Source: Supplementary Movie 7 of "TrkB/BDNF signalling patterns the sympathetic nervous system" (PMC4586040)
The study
The authors film living slices of chick embryo trunk. Primary sympathetic ganglia, made of neural crest cells, form near the dorsal aorta and later move dorsally to a permanent site beside the ventral root, which carries preganglionic axons from the spinal cord. The authors test what guides this move.

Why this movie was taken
It is one of several surgical manipulations. The ventral root (VR) was removed from the base of the ventral neural tube after dorsal migration had begun (about HH stage 25-26). The movie opens with a labelled schematic (PGN, preganglionic neurons; DRG, dorsal root ganglion; SN, splanchnic nerve; PSG, primary sympathetic ganglion; dashed outline, removed region). A single-panel greyscale confocal time-lapse follows. By the general methods, the label is EGFP electroporated into premigratory neural crest, slices are about 150 µm thick, and images were taken every 5 min, typically for 12-16 h. No clock or scale bar is visible in the frames checked; exact duration and image orientation are unsure.

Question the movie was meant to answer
How do the labelled cells behave, in position, shape and protrusions, after the ventral root is removed?

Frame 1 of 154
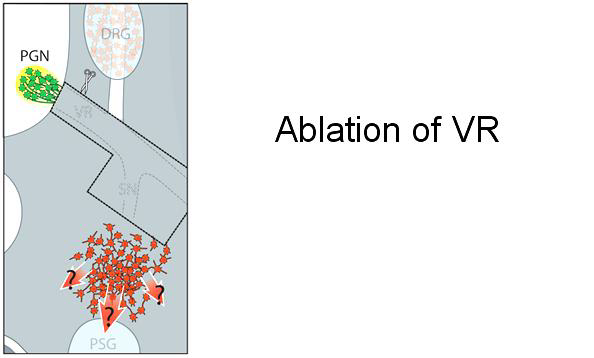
Sympathetic neuroblasts, descendants of trunk neural crest, first gather beside the dorsal aorta as the primary ganglion, then leave it and migrate dorsally to a permanent site next to the ventral root. Preganglionic neurons in the ventral spinal cord send their axons out through that root, and these axons will eventually synapse on the sympathetic neurons. The target's own input could therefore also be its guide, perhaps through a secreted attractant or by contact with the axons, and this experiment probes that dependence.

No living cells are shown yet; the opening schematic defines the starting condition. The sympathetic cells have already moved out of the primary ganglion, drawn as an empty outline, and form a loose cluster with short processes. The preganglionic cell bodies remain in the neural tube, but their axons are severed at the exit, and the dashed outline removes the splanchnic branch along with the root. Question-marked arrows pointing ventrally and to both sides ask whether the cells fall back or disperse without the root.

If they need a continuing cue, they should lose dorsal bias or change their protrusions. Surgery probably also removes root glia and nearby mesenchyme, so a response would not by itself implicate axons alone.

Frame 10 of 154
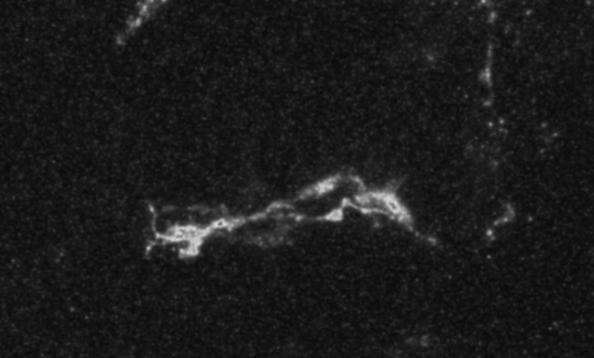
The sympathetic cells are now seen alive, and after the ablation they still hold together and extend processes. EGFP-labelled crest cells, probably the migrating neuroblasts, form a stretched, interconnected chain of bodies and thin bridges rather than the loose ball drawn in the schematic. Crest cells elsewhere often migrate in such contact-linked chains. EGFP marks only the electroporated cells, so unlabelled neighbours may fill the gaps.

The cell at one end puts out a thin process that forks into two opposed branches, and the cell at the other end tapers into a single process. Protrusion therefore does not require an intact root, although a fork could mean that the cell is probing without a dominant direction. If dorsal is up, as in the schematic, the chain lies mostly across the dorsal route, but that orientation is unconfirmed. The beaded strands farther away may be other crest derivatives, such as glia, or cell fragments. This first live view gives a starting state and cannot yet show movement.

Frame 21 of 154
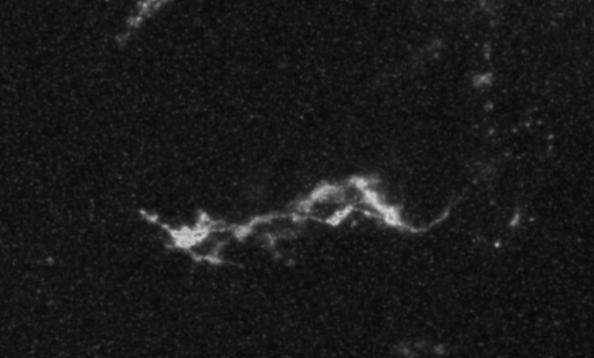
The crest cells are probing their surroundings without yet moving through them: both ends of the chain remodel protrusions while the bodies between stay nearly in place and linked. At one end, the fork is resolved. One branch lengthens, then pulls back among several short processes, and a single outward process later takes over. At the opposite end, the process extends, shortens sharply, then regrows along a curved path, bending away from its earlier course and becoming longer than before.

Such cycles probably reflect actin-driven extension followed by withdrawal where adhesion or guidance fails to stabilise the tip, though a tip leaving the focal plane could also look like retraction. The long curved process could equally be an early neurite. Opposed protrusions may pull against each other through the cell contacts, giving little net movement. Root loss has therefore not stopped motility, but this is probably only about an hour, too short to judge whether dorsal migration has stalled.

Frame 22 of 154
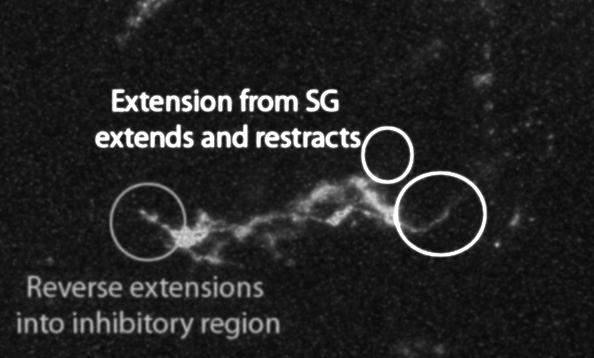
The crest cells have not changed: the movie holds the previous image still for labelling, so this view gives no new evidence of migration.

The labels do add the authors' reading. They treat the curved process as an extension from the sympathetic ganglion (SG) that extends and retracts, which fits the cycle already seen and favours unstable probing over a committed neurite. A second, smaller circle with the same label marks the space just beyond the bend of the chain, where no long process is visible yet. The process at the opposite end is called "reverse", entering an "inhibitory region". So the authors see the curved end and the bend as facing the place the cells should go, and the other end as facing away. A chain lying across the dorsal route could still have such a forward end, because the root normally passes obliquely outward from the neural tube, as the schematic draws it.

If tissue at the reverse end is normally repulsive, perhaps through ephrins or semaphorins, which exclude trunk crest from other territories, losing the root may remove an attractive bias that kept protrusions out. Inhibition itself is not shown here, and this slice has no intact root for comparison, so reverse probing could be normal.

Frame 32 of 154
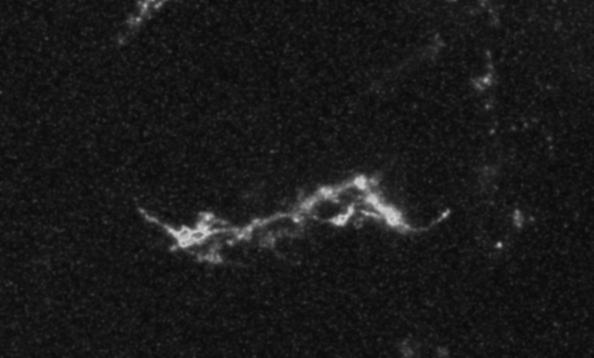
The crest cells take only one small step of change here: the image stays frozen under the labels for almost the whole interval, and the living tissue advances by a single time point, probably about 5 min. The cells therefore show what their protrusions look like next, but not whether they are holding or cycling them.

In that step the reverse process keeps its reach and looks straighter and more continuous, on a broader base, so whatever inhibits this region has not collapsed it at once. At the opposite end, the curved extension keeps its arc but loses its faint distal tip and ends in a compact bright swelling. That could be a growth-cone-like tip pausing, or membrane gathering as it begins to withdraw.

A branch beneath the reverse-end cells also dims, through retraction or loss of focus. The bodies stay linked and in place, which is expected over so short a time and says nothing yet about stalled migration.

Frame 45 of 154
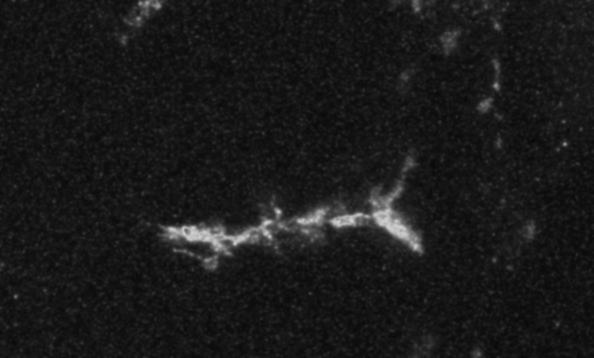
The crest cells withdraw both long processes and start a new one in another direction, so protrusion continues without a sustained heading. The curved extension shortens first and is gone about midway through the interval, leaving a blunt, bright end cell; a committed neurite there now looks less likely. The reverse process shrinks back to its cell bodies over the same period and only briefly puts out a faint tip again.

As the old processes disappear, the cell at the bend near the curved end grows a thin process sideways, away from the chain axis, and lengthens it. It grows through the spot beside the bend that the authors had circled, so they count it among the ganglion's extensions; if dorsal is up, as in their other movies, it points dorsally, the way the cells should migrate. Membrane and actin may be redirected there, though nothing here shows that one retraction triggers the other growth.

The chain also straightens: its upper, arched link to the bend is lost and a lower cell now carries the connection. The end cell's outward shift is small and could be tissue drift, so it is not evidence of migration.

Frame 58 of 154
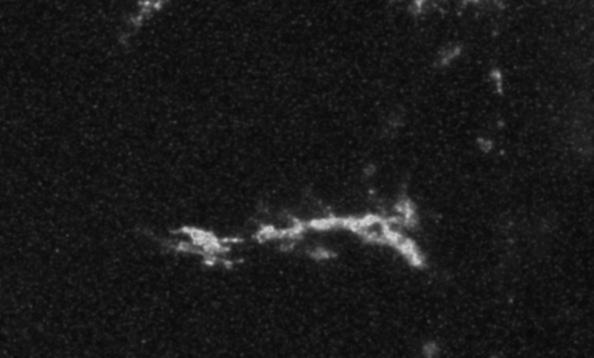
The crest cells give up the sideways process too, and the chain begins to divide. The process thickens and shortens first, then collapses over the middle of the interval to a compact clump at the bend, probably as its actin core contracts and membrane returns to the cell. It too was probing, so three headings have now been tried and abandoned without the root.

Meanwhile, the bridge between the reverse-end cells and the middle of the chain thins into beaded segments and then shows a gap, with short processes still facing across it. The middle cells draw toward the bend and merge into a thicker, continuous arch, while the reverse-end cells stay nearly in place. Contraction within the arch may be pulling a weak contact apart, though unlabelled cells or an out-of-focus strand could still bridge the gap. A faint patch beneath the middle cells also condenses into a separate spot, perhaps a rounding cell or a fragment.

Cohesion now looks less secure than I described, but one thinning link is not yet dispersal.

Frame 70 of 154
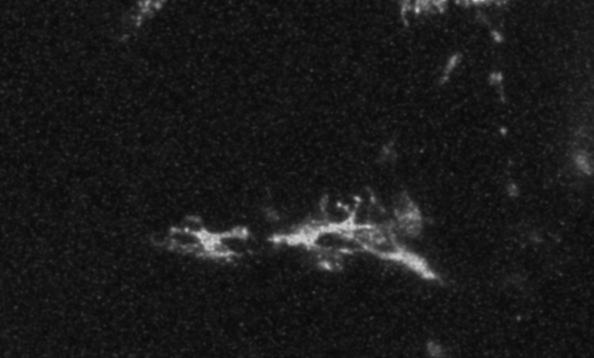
The crest cells keep opening new protrusive fronts, and now one end cell also shifts outward. A middle cell first sends a thin process straight past the bend, then withdraws it. A side branch rises from the same stretch, lengthens and curves back toward the reverse end, then thickens and breaks up into short beaded tips. Protrusions starting and failing within tens of minutes, if frames are 5 min apart, suggest that local actin fronts compete without a cue stabilising any one.

The end cell beyond the bend elongates and tapers outward, well beyond the nearly stationary spot below it, so drift alone no longer explains its movement. Its link to the middle cells thins into fine strands as the arch opens into a mesh, probably under tension. The gap to the reverse-end cells persists and widens slightly, strengthening the case for division.

The distant tissue changes too. A large, brightly labelled mass comes into view where the beaded track begins, probably the dorsal root ganglion or the axon exit point at the neural tube. It may enter by tissue movement or focus rather than by growing. A small labelled body also travels steadily along the track, though its identity is unknown.

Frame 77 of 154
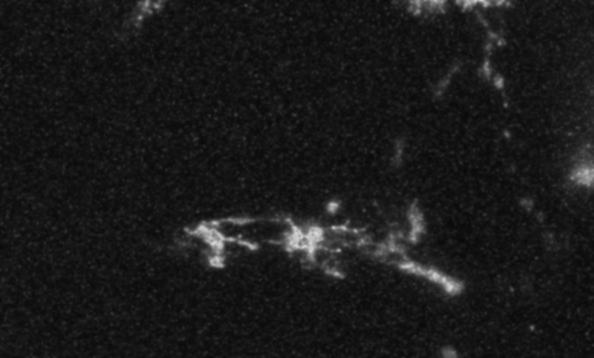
The regenerating root shows its first clear outgrowth in this interval, and the advancing end cell keeps moving outward at the same time. From the bright mass that recently came into view, a thin labelled strand lengthens down along the beaded track, its tip bending and branching among the older beads. This looks like axons or accompanying glia growing along a path marked by debris of the removed root, though a strand entering focus could add to it.

The end cell's tip changes from tapered to blunt and swollen, yet advances nearly twice as far as the nearby specks, so drift explains only about half of its movement. A blunt front that keeps moving is probably a broad, adhesive leading edge. Whether the root influences it cannot be told from the shared timing.

Behind it, the crest cells rebuild contact where the chain seemed to be dividing, and the weak point moves to the other end. The middle cells fork toward the reverse-end cells, and a thin branch spans the gap, so the division was not final. The middle arch collapses into a compact cluster and its side branch withdraws, leaving a separate round spot, perhaps a pinched-off fragment, while the links to the end cell thin into faint, broken strands.

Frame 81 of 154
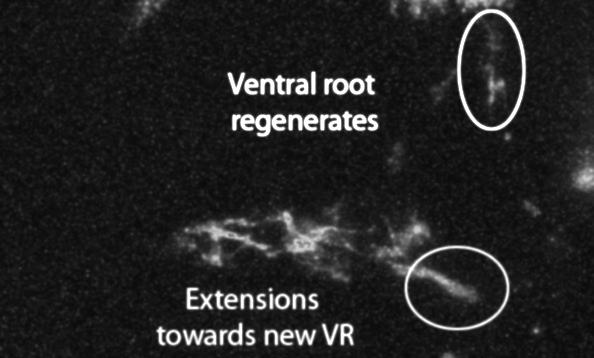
The crest cells turn their protrusive effort toward one another and outward at the end the authors label as extending toward the new ventral root. The end cell's tip thins and lengthens by more than the nearby specks shift. Meanwhile the reverse-end cells stretch into a thicker branch reaching almost to the middle cells, which open from a compact cluster into a ring with new arms. The spot I called a fragment fades into a wisp, so it may have been a protrusion tip.

The authors identify the strand growing from the bright mass as the regenerating ventral root. It continues to grow: its tip reaches past the bead it had been approaching, joins it through a short cross-branch and extends farther along the old track. The EGFP may mark crest-derived root glia or sensory axons, and electroporated motor axons are possible too.

A renewed attractant is plausible, because the root and the end process lengthen together. But the process does not point straight at the strand and remains well short of it, so a cue would have to act across a wide gap. The last step is a labelling pause with no change in the cells.

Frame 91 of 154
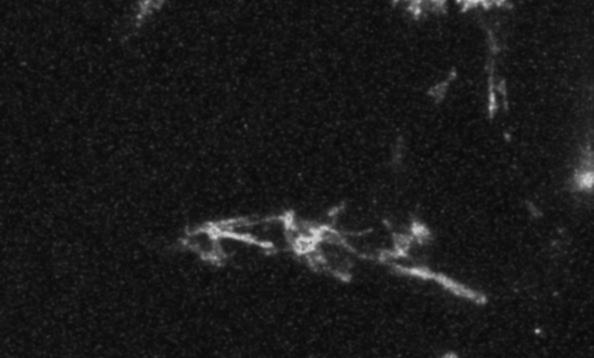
The crest cells and the root advance by only one time step here, because the image stays frozen under the labels for the rest of the interval. Even so, both growing structures continue in the directions they already had.

The advancing end cell lengthens its process modestly into a thick, straight rod, while its base and the nearby specks barely move, so this is extension rather than drift. Its shape suggests a bundled cytoskeleton, in contrast to the thin processes that collapsed earlier, but one step cannot show that adhesion is holding it.

The regenerating root also reaches slightly farther, and its main strand, with a parallel branch beside it, looks more continuous. The end process still slants away from the root's tip across a wide gap, so any guidance would have to act at a distance, and shared timing cannot establish it.

Behind the end cell, the arrangement is essentially as before: the upper strand from the reverse-end cells to the ring of middle cells persists, and thin strands run from the ring toward the end cell. Slightly clearer links may reflect a sharper image rather than new contacts.

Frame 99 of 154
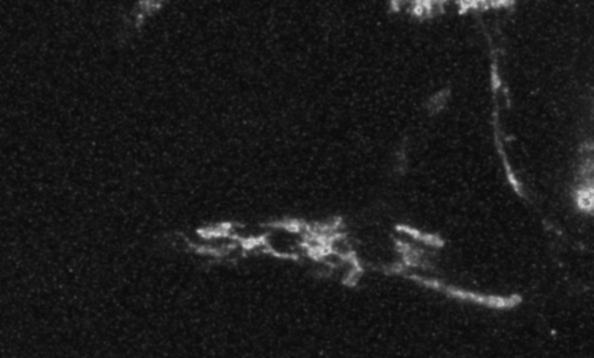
The regenerating ventral root now grows rapidly past the level of its earlier tip, while the crest chain draws together and extends its advancing end. The root's tip first splits into a short fork, then one branch takes over and lengthens steadily as a smooth, tapered strand curving toward the advancing process. This is clearer regrowth than before, though the EGFP could mark crest-derived glia or sensory axons, with motor axons unlabelled.

The advancing process lengthens by more than the nearby spot drifts, and its distal part bends from slanting away to running level, with a slight upturn at the tip. My argument that it points away from the root is therefore weaker. A gap still separates them, so a secreted attractant is plausible but unproven.

Above the process, a compact part of the end cell stretches into a second, roughly parallel rod, suggesting shared polarity. Farther back, a strand from the reverse-end cells joins the middle, and both thicken into a mesh, restoring cohesion.

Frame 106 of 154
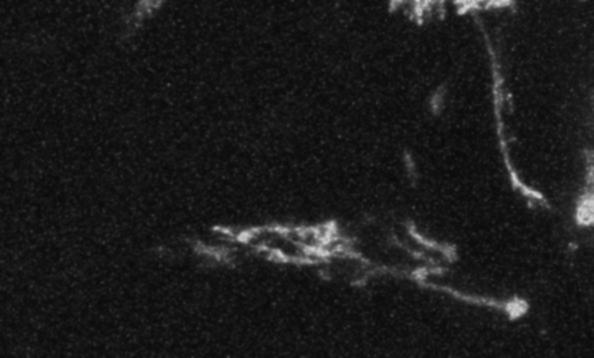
The advancing end cell stops lengthening its process and concentrates its contents at the front. The thick rod thins to a narrow stalk as its tip swells, then rounds into a bright bulb that advances only slightly. The rod may have been a stretched cell whose body has now moved into the tip, leaving a trailing tether, as in other neural crest cells that move by extending and then pulling the body forward. A stalled or withdrawing tip, or rounding before division, would look similar; whether the bulb moves on, shrinks back or splits should separate these.

The regenerating root probes with a brief fork, then consolidates a branch that turns toward the bright labelled cells at its side rather than continuing down toward the bulb. My reading that it curves toward the advancing process is therefore weaker.

The second rod bends and swells at its tip without much advance. Farther back, the upper reverse-end cell draws in toward the middle while its lower neighbour dims, and the middle cells stretch into strands still linked to the end cell, probably under tension along the chain.

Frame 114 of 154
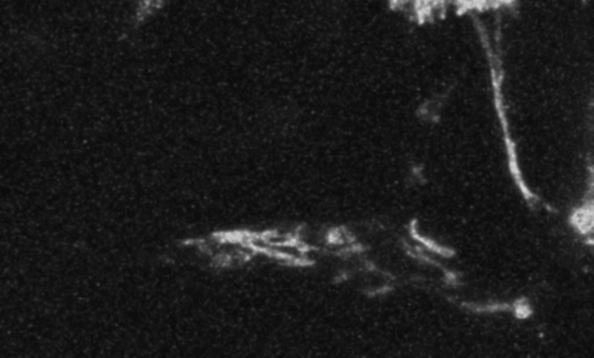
The crest chain is separating again, with the cells behind the advancing end drawing back toward the reverse end. There a pointed process lengthens over about three-quarters of the interval, then pulls back roughly half of what it gained, so reverse probing resumes even with the root regrowing but is still unstable. The middle mesh gathers into parallel strands that shift the same way, and late on a gap leaves a rounded body behind. The strands to the end cell fade to fragments, probably because tension outlasts adhesion, though loss of focus could contribute.

The advancing bulb edges outward early, then stops without splitting, which weakens the division idea. Its rear tether fades and only the stretch nearest the bulb stays bright, consistent with rear release but without the forward travel that would confirm migration. The second rod sharpens into a thin curve without advancing.

The regenerating root thickens as a second strand joins near its origin, suggesting bundling. Its bend straightens and a fine tip probes toward the bright neighbouring cells, so it still does not head for the bulb.

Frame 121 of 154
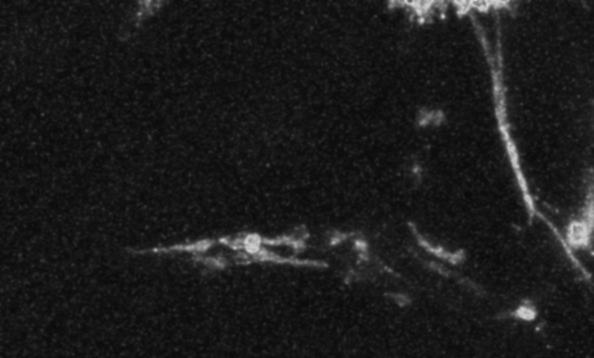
The regenerating ventral root now sends a pioneer-like branch past the bright labelled cells it seemed to be approaching. Its tip probes in short forks at first, then one thin branch lengthens quickly in the middle of the interval and runs straight beyond them. Those cells were therefore probably not its endpoint, as I had implied, though they may offer a surface to follow. A short side twig points back toward the chain but gains little, and the main branch's course still leaves the advancing bulb well to one side.

The crest chain meanwhile becomes more polarised in reverse. The reverse-end process first shortens, then regrows into a long, tapered spike, well beyond its earlier reach, so root regrowth has not suppressed probing there. Late on, a bright ring-like body appears among these cells, perhaps a cell rounding for division or a body moving into focus.

The bulb's tether shortens almost to nothing while the bulb barely advances, which suggests rear retraction into a compact, stalled cell rather than sustained migration.

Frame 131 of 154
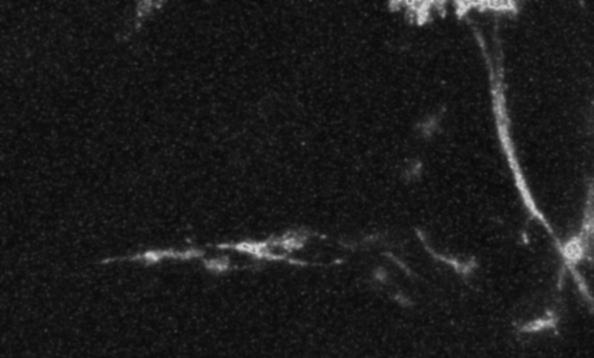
The advancing end cell leaves its compact state and reorients toward the regenerating root. It flattens into a wedge with a tapered rear, then edges outward, and by the end its front tilts up in short arms toward the root. The front gains about twice as much ground as the rear, so the cell is stretching. The speck just ahead of it moves about as far as the front, so either the cell is pushing the speck or part of this shift is local tissue movement; the turn of the front is firmer evidence than the advance.

The root consolidates at the same time: its pioneer branch thickens, and a rounded labelled cell shifts onto it, possibly a glial precursor using it as a substrate. The side twig nearer the chain lengthens, then fades to an isolated speck. A new branch appears beside the rounded cell, from it or from the root, and points toward the end cell across a narrowing gap. This favours short-range attraction, though contact is not visible.

The reverse-end spike also extends, and a bright body follows it, so the chain is pulling both ways while its middle links fade. The ring-like body flattens into a branched cell without visibly dividing.

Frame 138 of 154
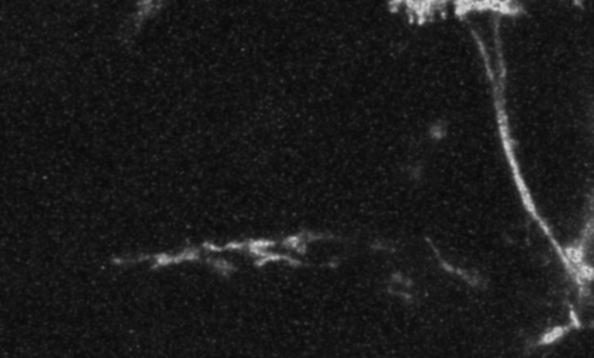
The advancing end cell now commits to the root side, turning its front sharply and sending a thick process up toward the regenerating root. A small bright segment first appears below the root near mid-interval, linked to the cell's front by a faint arc. It joins the cell body in an L shape, then thickens and lengthens until only a short gap remains. The faint branch reaching down from the rounded cell fades just before this, so the two may have met or one replaced the other; contact is still not resolved. The body also moves forward, front and rear together, while the tip of the separated curved cell behind it gains no ground, consistent with local adhesion or a short-range attractant stabilising this front.

The rounded cell on the root elongates along it, then resolves into two ring-like bodies. Division is possible, but a second cell sliding into view would look similar. The root's distal branch beyond them is no longer distinct.

The reverse-end spike loses its faint tip, and a brief side process there is withdrawn. Reverse probing has paused, while the rest of the chain changes little in position and remains visibly separated from the end cell.

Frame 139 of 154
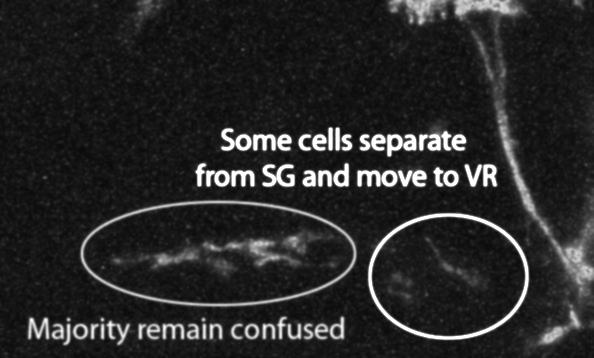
The crest cells do not change here: the chain, the end cell and the regenerating root all match the previous view, so this is another labelling pause.

The labels give the authors' reading: most cells "remain confused" while some separate from the sympathetic ganglion (SG) and move to the ventral root (VR). "Confused" fits the main group, which has repeatedly extended and withdrawn processes in both directions with little net travel. The separating group they circle includes the thin curved cell and the faint bodies beside it, while the end cell reaching for the root, which turned most clearly, lies just outside the circle.

A split response would fit a regrowing root whose attractant or contact reaches only the nearest cells, but differences in competence or adhesion could also produce it. The separation is visible; arrival at the root is not yet.

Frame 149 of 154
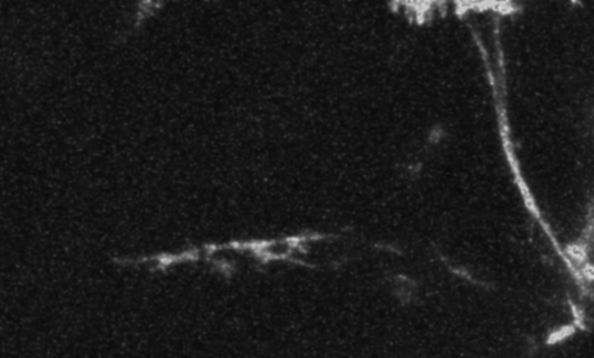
The crest cells advance by a single time step here, since the image is frozen under the labels for the rest of the interval, so only small changes can be read. The main group's upper side looks more continuous and tapers slightly farther toward the regenerating root, while its reverse tip keeps its position. That fits a group stretched between two ends rather than translocating, but one step cannot separate a new link from a change of focus. A thin segment appears ahead of this front, perhaps a detached process or another cell entering focus.

The separated curved cell extends its leading end slightly; it and the faint bodies beside it remain well short of the root. The end cell changes more: its rear draws forward and its upward process lengthens and brightens, leaving only a small gap below the root. This continues the turn already under way and keeps short-range guidance or adhesion plausible, though contact remains unresolved and the process has not been followed long enough to call it a firm attachment.

The root stays consolidated, and its paired ring-like bodies hold position, leaving their origin uncertain.

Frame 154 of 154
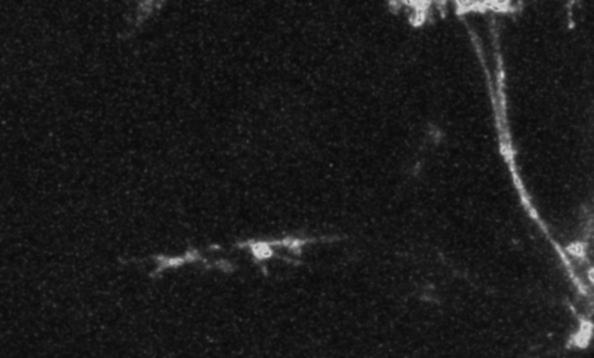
The end cell pulls its rear in and gathers its body beneath the regenerating root, completing a turn toward it. The trailing arm collapses abruptly early in the interval, leaving specks behind, probably retraction remnants, while the body compacts at the base of the upward process. That process then thins, so it was not a stable anchor. A small gap to the root remains, and contact is unproven.

The main group's more continuous upper side also proves brief: its upper strand breaks, and a middle cell rounds up into a bright body, through contraction or perhaps before division. The remaining processes still point both ways without net travel, which supports the authors' "confused" reading.

The separated curved cell fades almost completely, through retraction or loss of focus, but a faint body beside it shifts steadily toward the root. The movie therefore ends with root-directed movement in a few cells and an indecisive majority, consistent with, but not proving, guidance by the root.

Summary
Trunk crest-derived sympathetic neuroblasts normally leave the primary ganglion beside the aorta and migrate dorsally to the ventral root. Here the root was removed after that migration had begun (frame 1, schematic). The title and three labelling pauses (frames 1-9, 22-31, 81-90, 139-148) are frozen images, leaving 115 live frames, about 9.5 h if they are 5 min apart and none was dropped. The views at frames 32, 91 and 149 are each only one time step later than the view before the pause.

The cells began as a linked chain (frame 10). They repeatedly extended and withdrew processes in several directions, with little net travel (frames 10-58). Links between them thinned, re-formed and broke (frames 58-114), probably under opposing tension. A labelled strand, which the authors call the regenerating root, grew out from a bright mass from about frame 72. Over the same period the advancing end cell extended steadily outward (frames 70-99), then rounded into a bulb (frame 106).

The root kept growing and branched past other labelled cells (frames 91-121). The end cell turned toward it (frames 131-138) and gathered beneath it, without resolved contact (frame 154). The main group stayed behind, fragmented and still probing both ways, including a long reverse spike (frames 121-131).

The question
The movie answers this partly. Without the root, the cells stay motile and extend processes but lose a consistent heading. Most hold position while they stretch, thin and separate, and their protrusions cycle forward, sideways and in reverse (frames 21, 45, 58, 121). They neither return together toward a visible primary ganglion nor disperse widely. Once the root regrows, one end cell clearly turns toward it (frames 131-154), and a faint body beside the chain also shifts that way, while the majority does not (frames 139, 154).

In the study's intact-root movies, cells instead send long processes to the root (Supplementary Movie 4) or condense into a compact ganglion beside it (Supplementary Movie 3). The contrast supports guidance by the root but does not prove it: those are other slices, orientation here rests on the schematic and companion movies, surgery may remove other tissue, and cells may leave focus.

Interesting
1. The regrowing root carries EGFP, and its tip forks like a growth cone (frames 94-121). It may contain glial precursors, sensory axons or electroporated motor axons. I am confident of the growth, not of its identity. Staining for Sox10, neurofilament and a motor-axon marker would test this.

2. The end cell's sustained extension begins at about the time the root strand emerges (frames 70-80), far from it; its tip then advances about two and a half times as fast as nearby specks drift. It turns sharply only when a labelled branch comes near (frames 131-138). A long-range cue followed by short-range attraction or contact would fit, but so would coincidence. Confidence is low to moderate, from one cell. Beads releasing candidate factors, receptor knockdown and membrane-labelled high-resolution imaging would separate these.

3. The chain's links repeatedly break and re-form (frames 58-77, 92-99, 114, 154), and its main group hardly moves while its ends pull apart. Mutual traction may hold undecided cells in place, a guess with low confidence because unlabelled neighbours are invisible. Laser-cutting a link and watching for recoil, or perturbing N-cadherin, would test it.

